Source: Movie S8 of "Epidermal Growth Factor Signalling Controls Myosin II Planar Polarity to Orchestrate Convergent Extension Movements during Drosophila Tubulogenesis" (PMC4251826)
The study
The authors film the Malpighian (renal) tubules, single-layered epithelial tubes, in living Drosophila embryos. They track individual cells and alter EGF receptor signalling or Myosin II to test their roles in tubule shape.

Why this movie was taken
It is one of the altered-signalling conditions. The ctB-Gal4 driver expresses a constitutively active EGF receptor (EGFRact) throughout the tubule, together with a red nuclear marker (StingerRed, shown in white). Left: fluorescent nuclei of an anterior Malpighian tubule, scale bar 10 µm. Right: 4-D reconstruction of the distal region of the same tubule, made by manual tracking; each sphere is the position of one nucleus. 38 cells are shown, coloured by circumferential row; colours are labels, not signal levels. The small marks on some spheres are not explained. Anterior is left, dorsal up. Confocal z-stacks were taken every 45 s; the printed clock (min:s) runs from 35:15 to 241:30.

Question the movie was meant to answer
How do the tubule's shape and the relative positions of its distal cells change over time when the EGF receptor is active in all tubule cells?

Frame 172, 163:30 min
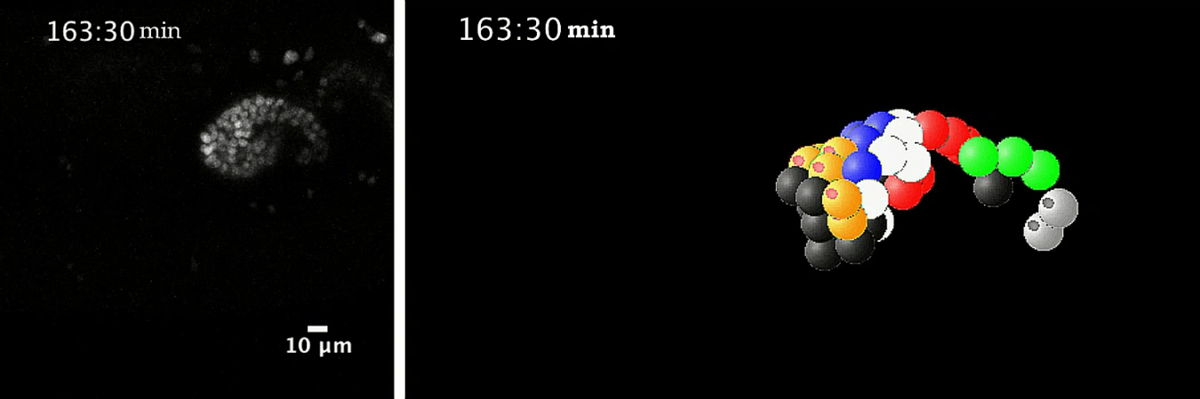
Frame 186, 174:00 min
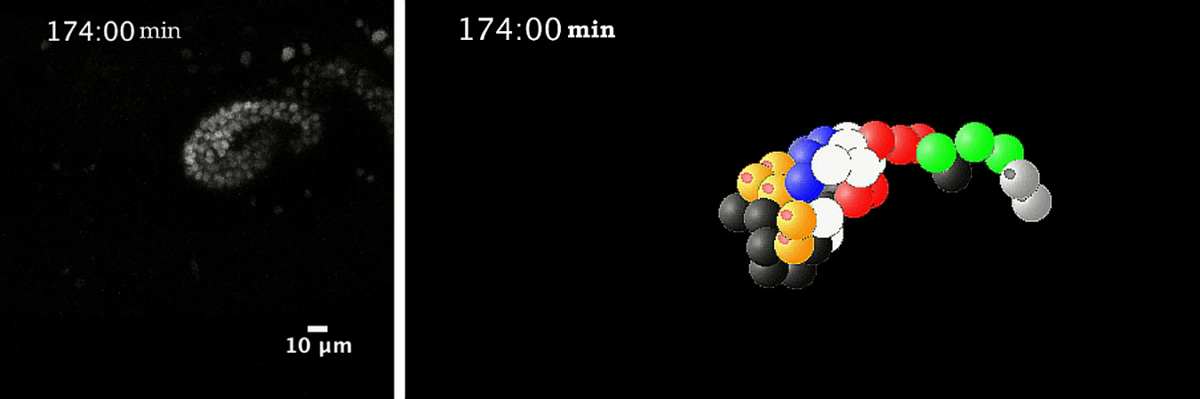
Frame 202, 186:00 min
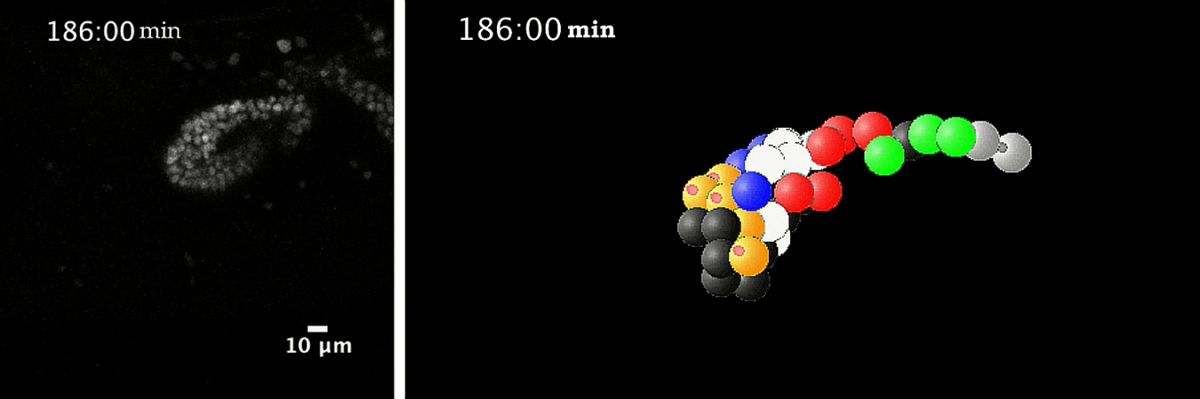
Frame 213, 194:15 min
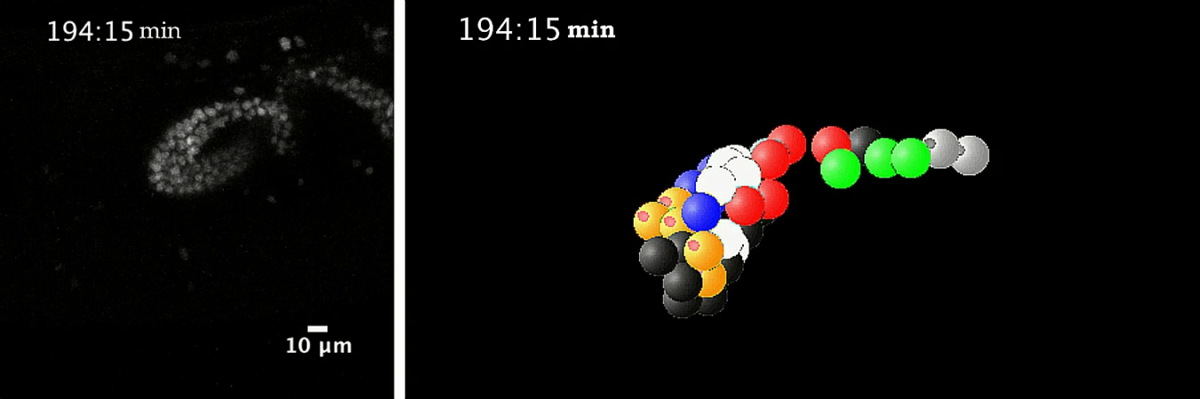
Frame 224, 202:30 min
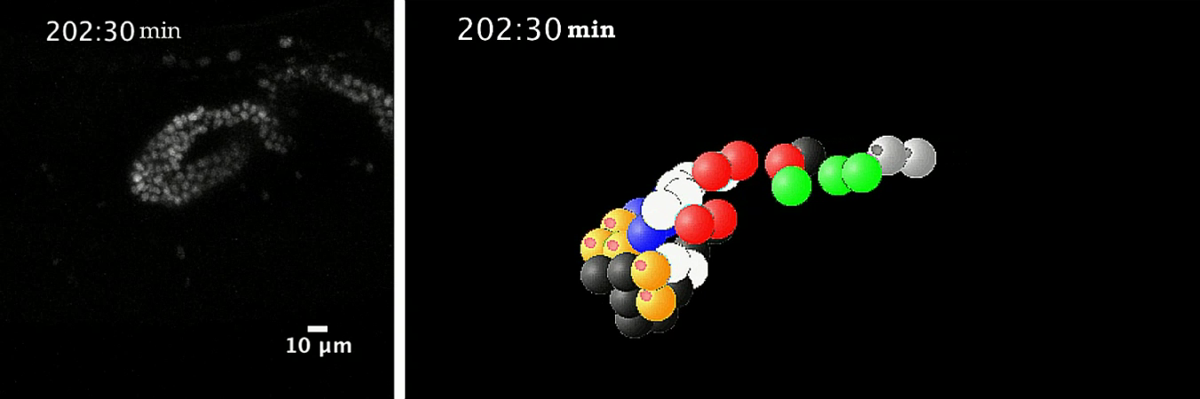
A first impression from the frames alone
The distal arm appears to turn about its own long axis by a large part of a circumference within about 20 min. Seen in frames: until about 174 min the dark cell lies ventral to the three-cell file. By 182 min it is behind the file, by 188-194 min it is on the dorsal side, and it stays there to the end. It keeps nearly the same axial position beside the first cell of the file. The vertical change is roughly one arm diameter. Inference: a purely circumferential crossing with little axial slip fits turning of a slender tube better than intercalation, which should also change axial spacing. The turn coincides with the switch from unfolding to whole-tubule transport. The broad bend does not visibly make the same turn, so the tube would be twisted between arm and bend. A consistent handedness would be an unexpected axial behaviour. The alternative is one cell migrating around the circumference as a real neighbour exchange.

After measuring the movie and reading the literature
Part of a renal tubule's arm appears to roll
In one fly embryo with the EGF receptor switched on throughout a renal tubule, three nuclei on the near side of the thin distal arm and one on the far side cross it in opposite directions within about 15-20 minutes, as if that short stretch of tube rolls by roughly a quarter turn.

What is missing comes first. This is one event in one tubule. The tests that would settle a roll (3-D angles of every arm nucleus, cell outlines, more tubules, a control) cannot be run on these movies, and a tracking-free optical-flow test did not show the sharp step.

The first reader saw one dark cell cross from below to above a file of three green cells. The crossing is there. Against the green file the dark cell goes from about 25 px ventral to about 23 px dorsal, passing at 183-186 min, with less than one sphere of axial slip, and behind the green cells. It is largely hidden at that moment, but its position falls on a raw nucleus.

The reader's refutation was that only the dark cell changes angle. It does not hold. Registered on the raw image and measured against the arm's own outline, 4 of 4 nuclei cross: three green ones on the near face go ventral, the dark one on the far face goes dorsal. Raw strips following the green cells show the near-face crossing at about 178-195 min. A red cell passes from back to front only at 206-208 min; it hardly moves across the arm and sits poorly on raw nuclei during the crossing, so it adds little.

Opposite motion on opposite faces fits a roll. Against a rigid roll, the estimated angles are unequal (45-125°), and one green cell moves before and after the main step. Collective circumferential cell movement remains possible.

The bend does not share the turn: two of two red nuclei at its inner edge stay in view there while the arm turns. Later one of the two moves over the near face, with axial slip, and the other stays, so I do not claim an opposite turn.

The turn coincides with straightening of the hooked distal part: the grey pair swings by over 100° in the image. The greys are not the tube's end; untracked nuclei lie beyond them. Passive torsion is a reasonable but untested cause. Tip cells are known to hold, detach and recoil, but none is marked here.

Handedness is not supported. In the EGFR-DN tubule, by eye, one pair wobbles both ways and the reds keep their order. Controls were not testable.

The paper's figure for this movie shows only its first and last frames, and the text passages read report intercalation and speed, not a turn. Twisting is known in the fly hindgut (abstracts only). I found no report for these tubules.

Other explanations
1. Collective circumferential cell movement with a common sense, not a roll of the tube. FOR: unequal angles, axial changes of the dark cell, g1 moving before and after the main step; circumferential movement is what the paper describes in control tubules. AGAINST: the green file keeps its order and roughly its spacing. About 25%; nuclei alone cannot separate this from a roll.
2. One cell migrating round the tube. FOR: the paper reports distal intercalations at near wild-type rate here (37±4.3 min). AGAINST: 3 of 3 green neighbours move as well, in the matching sense. About 8%.
3. Arm tilt or whole-embryo roll. AGAINST: tilt does not reverse order across the outline; 2 of 2 bend reds do not follow the arm. Under 5%.
4. Mis-tracking of the hidden dark cell. FOR: it is seen only as a sliver at the crossing. AGAINST: it sits on a raw nucleus, and near-face nuclei cross in the raw strips. About 5%.

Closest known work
Nearest paper opened: PMC3898071 (passages). Tip cells bind successive alary muscles for about 30 min, detach under load and recoil forward. Same tubule and the same forward pull; no axial rotation in the passages returned for rotat/twist. Left as new: the coordinated crossing of near- and far-face nuclei in the distal arm, in one tubule.
PMC4251826 (source, opened): circumferential intercalation and cell speed; no roll of the tube.
PMC5997448 (abstract only): hindgut twists left-right by chiral cell sliding. An epithelial tube twisting in the same animal, but another organ and with handedness, which is not shown here.
PMC11486408 (abstract only): hindgut rotation and elongation controlled separately.
PMC8354640 (abstract only): zebrafish heart tube torsion; different tissue.
PMC3319558 (abstract only): left-right differences between renal tubules.

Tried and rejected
Optical flow across the arm: only about 1-2 px through the main crossing and 5 px overall, so it failed as positive control and was not used on controls. Automatic dark-cell track, lost behind the green cells, redone with anchors. r3 before frame 188 is another red cell and is not used. First registration was edge-biased, replaced. Sphere radius as depth cue: no usable change. Opposite roll of the bend: withdrawn, as only 1 of 2 nuclei moves, with axial slip, and the outline there is noisy. S6 judged by eye, not fitted.

